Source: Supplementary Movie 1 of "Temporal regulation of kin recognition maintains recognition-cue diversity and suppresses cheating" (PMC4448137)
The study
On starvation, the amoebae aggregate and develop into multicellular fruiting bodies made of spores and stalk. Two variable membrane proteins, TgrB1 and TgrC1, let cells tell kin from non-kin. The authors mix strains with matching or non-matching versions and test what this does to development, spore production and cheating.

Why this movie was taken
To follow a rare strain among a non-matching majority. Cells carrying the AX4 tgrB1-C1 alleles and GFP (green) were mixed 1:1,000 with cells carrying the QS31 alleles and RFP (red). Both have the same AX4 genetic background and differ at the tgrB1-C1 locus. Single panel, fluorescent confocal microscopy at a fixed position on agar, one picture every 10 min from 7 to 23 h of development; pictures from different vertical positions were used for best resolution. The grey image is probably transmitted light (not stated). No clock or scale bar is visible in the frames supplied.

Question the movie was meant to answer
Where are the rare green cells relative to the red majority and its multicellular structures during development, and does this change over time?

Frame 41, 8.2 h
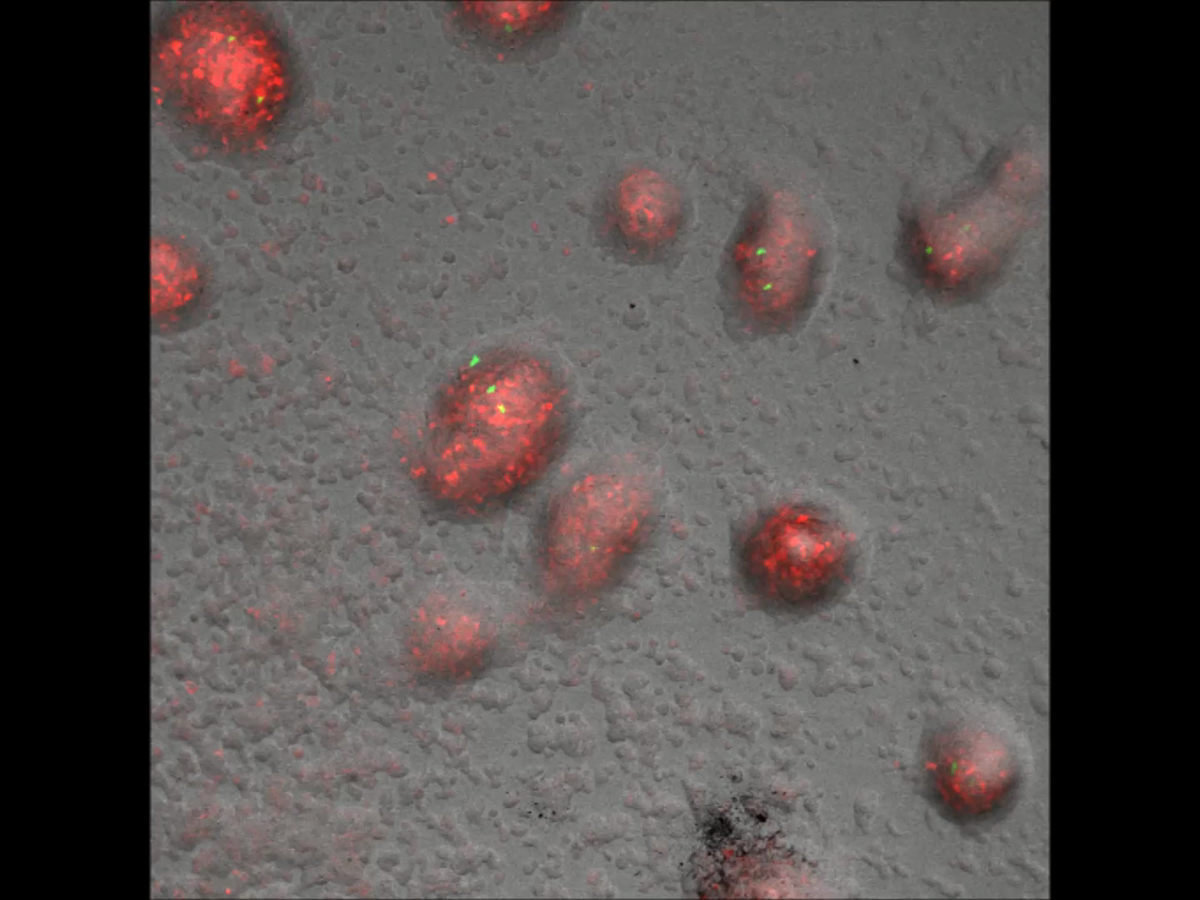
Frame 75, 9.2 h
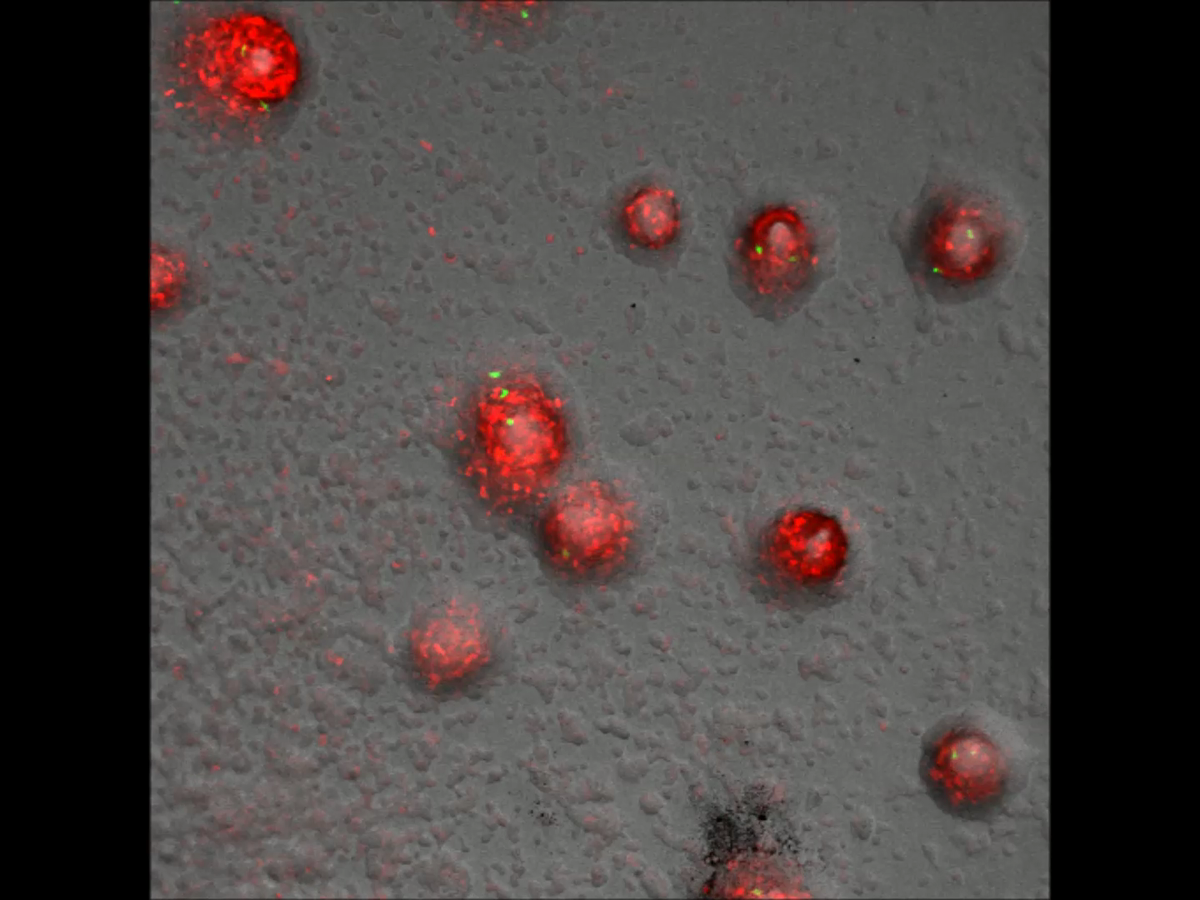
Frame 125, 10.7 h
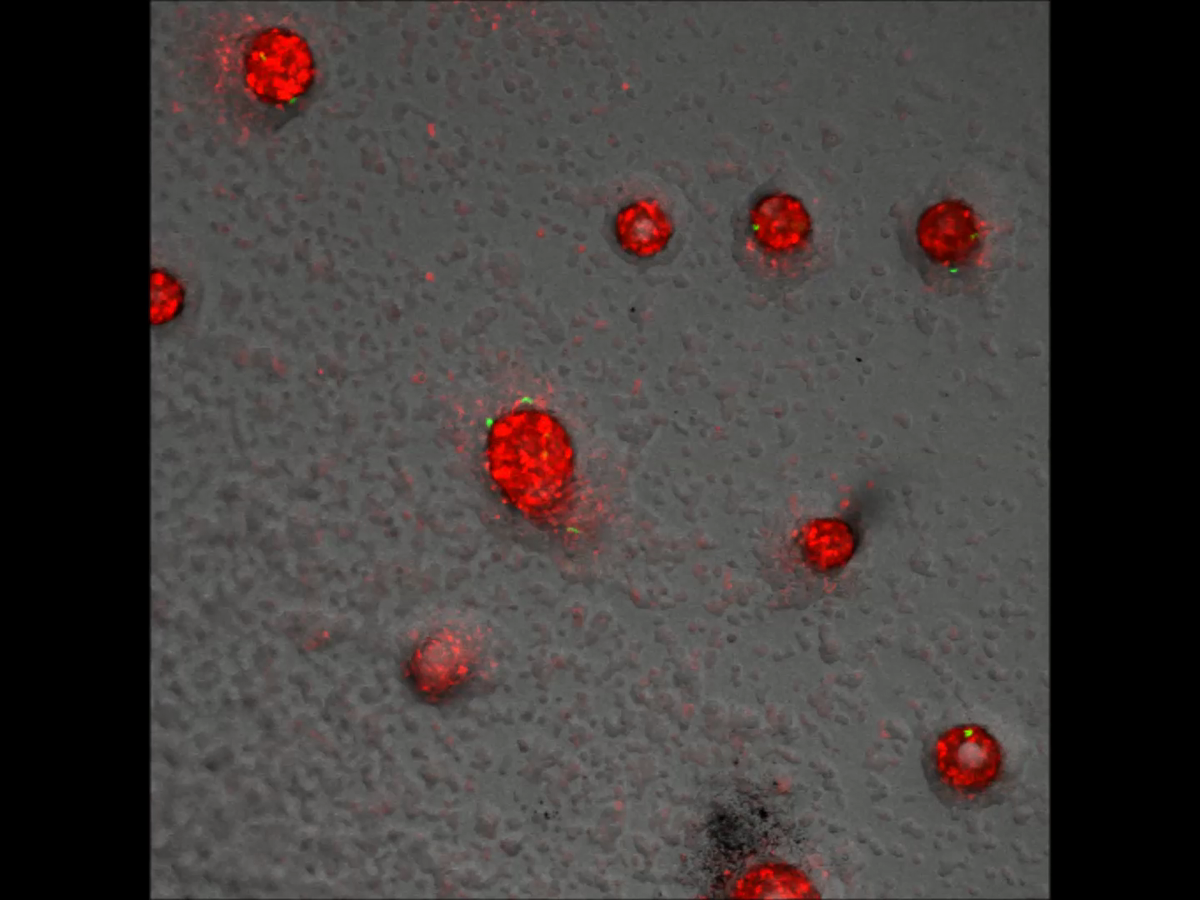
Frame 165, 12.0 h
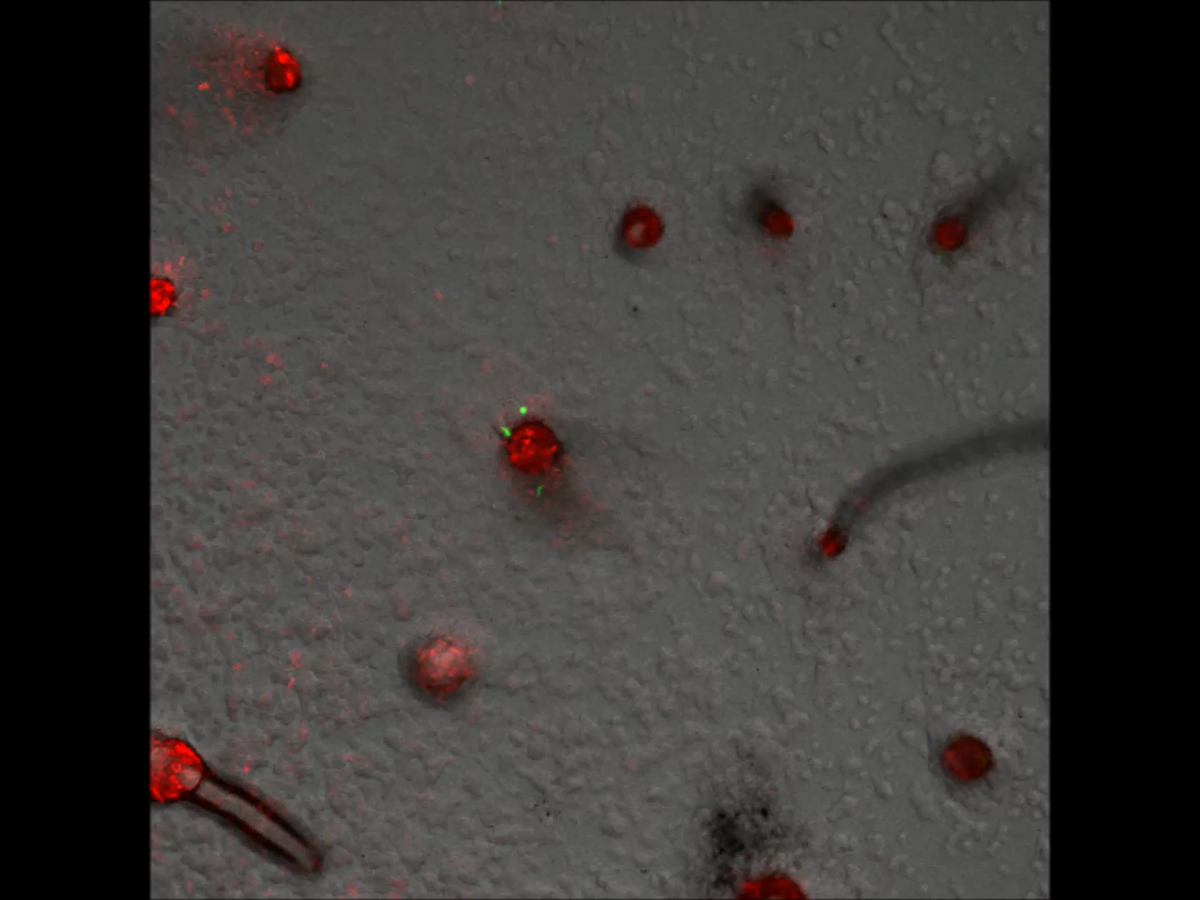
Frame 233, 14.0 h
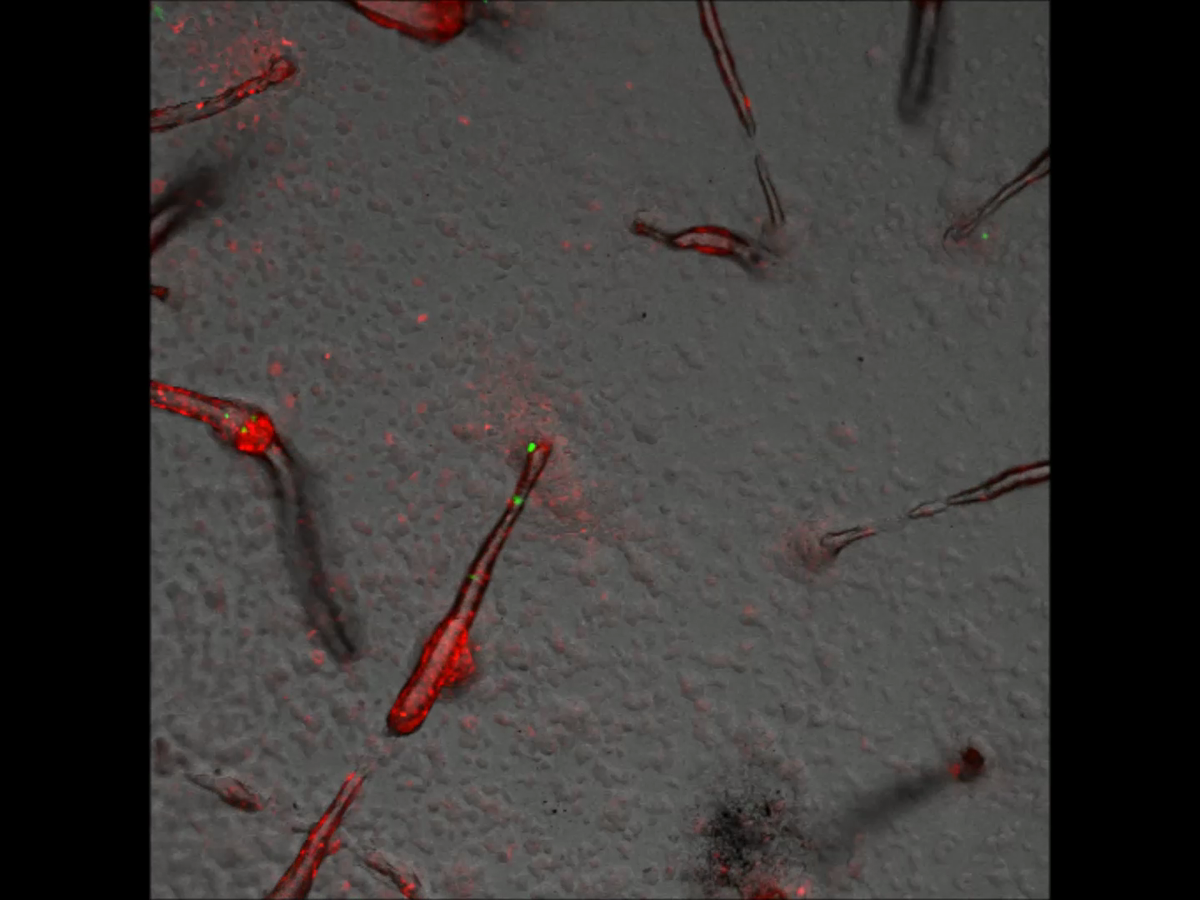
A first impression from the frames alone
Excluded GFP cells follow the retreating mound edge inward, while many loose RFP cells stay behind. Seen: after the core becomes sharp-edged at 10.7 h, the GFP cells outside it are not left in the halo. The two rim cells stay at or near the edge as the base shrinks to a fraction of its width. The third crosses the halo stepwise toward the base from 10.7 to 12.5 h, looking elongated or curved on the way. A patch of loose RFP cells stays at the old footprint, still visible at about 16 h. Known: amoebae outside an aggregate can keep responding to its cAMP. Inference: these GFP cells may be denied a place in the cohesive core yet still be attracted to it. Exclusion would then be a balance between chemotaxis and failed cohesion, and re-entry would begin as soon as they are displaced rather than suddenly at the slug stage. The strays that truly give up would be RFP majority cells. Passive dragging by weak adhesion or sheath is an alternative.

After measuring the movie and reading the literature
Excluded rare amoebae stay near shrinking mound edge
In one mound, three of three rare non-kin amoebae shut out of the core moved inward as it shrank, but majority cells around them also moved inward on average and two of six rare edge cells in the movie were finally left behind, so no special attraction is shown.

First, what is missing. The claim that rare excluded cells are specially attracted to the mound needs a matched green control, depth information and a cAMP readout. None exists here, and there is no second movie. The one test possible, green against red motion, did not support the claim and is itself weak.

The motion is partly there. In the central mound three of three outside green cells move inward while the focus is steady. The two rim cells stay close to the edge as the core shrinks, and one ends over the base. The third crosses the halo on a straight path, but the edge retreats faster than it follows, and it is still outside at 12.0 h. Its reported arrival requires a 33-pixel jump across a change of focus. The whole stretch is 12 pictures.

Red cells also drift inward: 0.96 +/- 0.22 pixels per picture over 201 links, where shuffled time order gives about zero. The three green cells averaged 3.3 against 1.8 for 18 near-edge red tracks, p=0.16. A red neighbour of the rim cells moved at their rate. Against my reading, shuffled order yields 8 tracks for 18 real ones at the stricter gate and about 18 for 27 at the looser, so many red tracks may be false. Equality is therefore not proven. The third green cell was faster than 14 of 14 and 17 of 18 red tracks, but it is one cell.

Nor are green cells spared. Of six edge or outside green cells in four mounds, three ended over a core, two were left behind and one is unresolved. The two left behind are a cell in the right mound's residue to about 17 h, and a central rim cell in the abandoned slug tail to frame 329. Most in-focus red spots left the old footprint before the refocus, although dimming may contribute. At 1:1000 the residue would be red anyway (inference).

The simplest account, about 65% likely, is ordinary consolidation with incomplete rejoining of both genotypes. The cause of motion is untested: crawling, dragging and projection all remain.

The source paper already reports exclusion then rejoining, draws these rim cells in Fig. 3b, and shows an intermediate state at 10 h, so gradual release is not new. What it leaves out is the individual paths and the two left-behind green cells. Related opened papers describe partial inclusion of tgr mutants and living strays in pure cultures.

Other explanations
1) GFP cells are specially attracted but denied cohesion. For: C moves straight, bends and elongates, and was faster than nearly all red tracks. Against: p=0.16 with three GFP cells; C is 1 of 3; rim cells match red rates; 2 of 6 GFP edge cells left behind; no cAMP readout. About 10%.

2) Passive dragging by sheath or weak adhesion. For: A and B stay near the edge at about its rate of retreat. Against for C: the edge moved away from it and it crossed the halo later. About 35% for A and B, under 15% for C; overlaps with the best explanation.

3) Projection and focus. The finger leans and the picture is refocused at 165. May account for B's apparent entry and C's apparent arrival; cannot account for motion at 109-159. About 20% as main cause of the claimed re-entry.

4) Strays that give up are only red. Contradicted: 2 of 6 GFP edge cells left behind. At 1:1000 a red residue is expected by numbers (inference).

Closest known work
Nearest, opened: PMC4448137 (source). Same: exclusion to the edge, later rejoining, gradual loss of recognition. Left as new: only the path of a few cells in the interval and that 2 of 6 were left behind.

PMC4404348 (opened, passages): tgrC1-null cells mixed with AX4 are likely carried into aggregates through incomplete segregation. Same kind of partial exclusion; different cells, no edge-following.

PMC11088635 (opened, passages): tgrB1-null cells in mixes sit central and posterior in fingers and in the basal disk. Same system, later stage.

PMC4184345 (opened, passages): isogenic cells remaining outside aggregates are alive and moving, so a red residue is ordinary; not mound halos.

Not opened, abstracts in searches only: PMC7081983 (loners), PMC6478855 (cAMP waves continue in mounds and slugs), PMC5288501 (Tgr greenbeard). PMC4689215 was not available.

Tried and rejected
Treating every frame as a time point: only 12 pictures. Drift as cause: about 0-2 px per picture up to frame 148, up to 6 px registered at 154-165 near the refocus. Edge distance across 159-165: not trusted. Red linking at 16 px: outer NW tracks drift outward (-2.2 +/- 1.0), as do several outer tracks at smaller gates, to -4.6. Individual red tracks as firm evidence: weakened by the shuffled-order null. At the 9 px gate 3 of 14 near-edge red tracks did not move inward, 3 of 18 at 13 px. The linker recovers all three visible outside GFP cells, which are sparse, so that positive control is easier than the red task. Ring intensity alone: confounded by glow from the core. Joining C to (558,463): unsafe. Right mound: whether the outside or the core GFP cell ended in the residue is uncertain at 165-176; one was left either way. A's identity to frame 257 was rechecked and looks continuous.

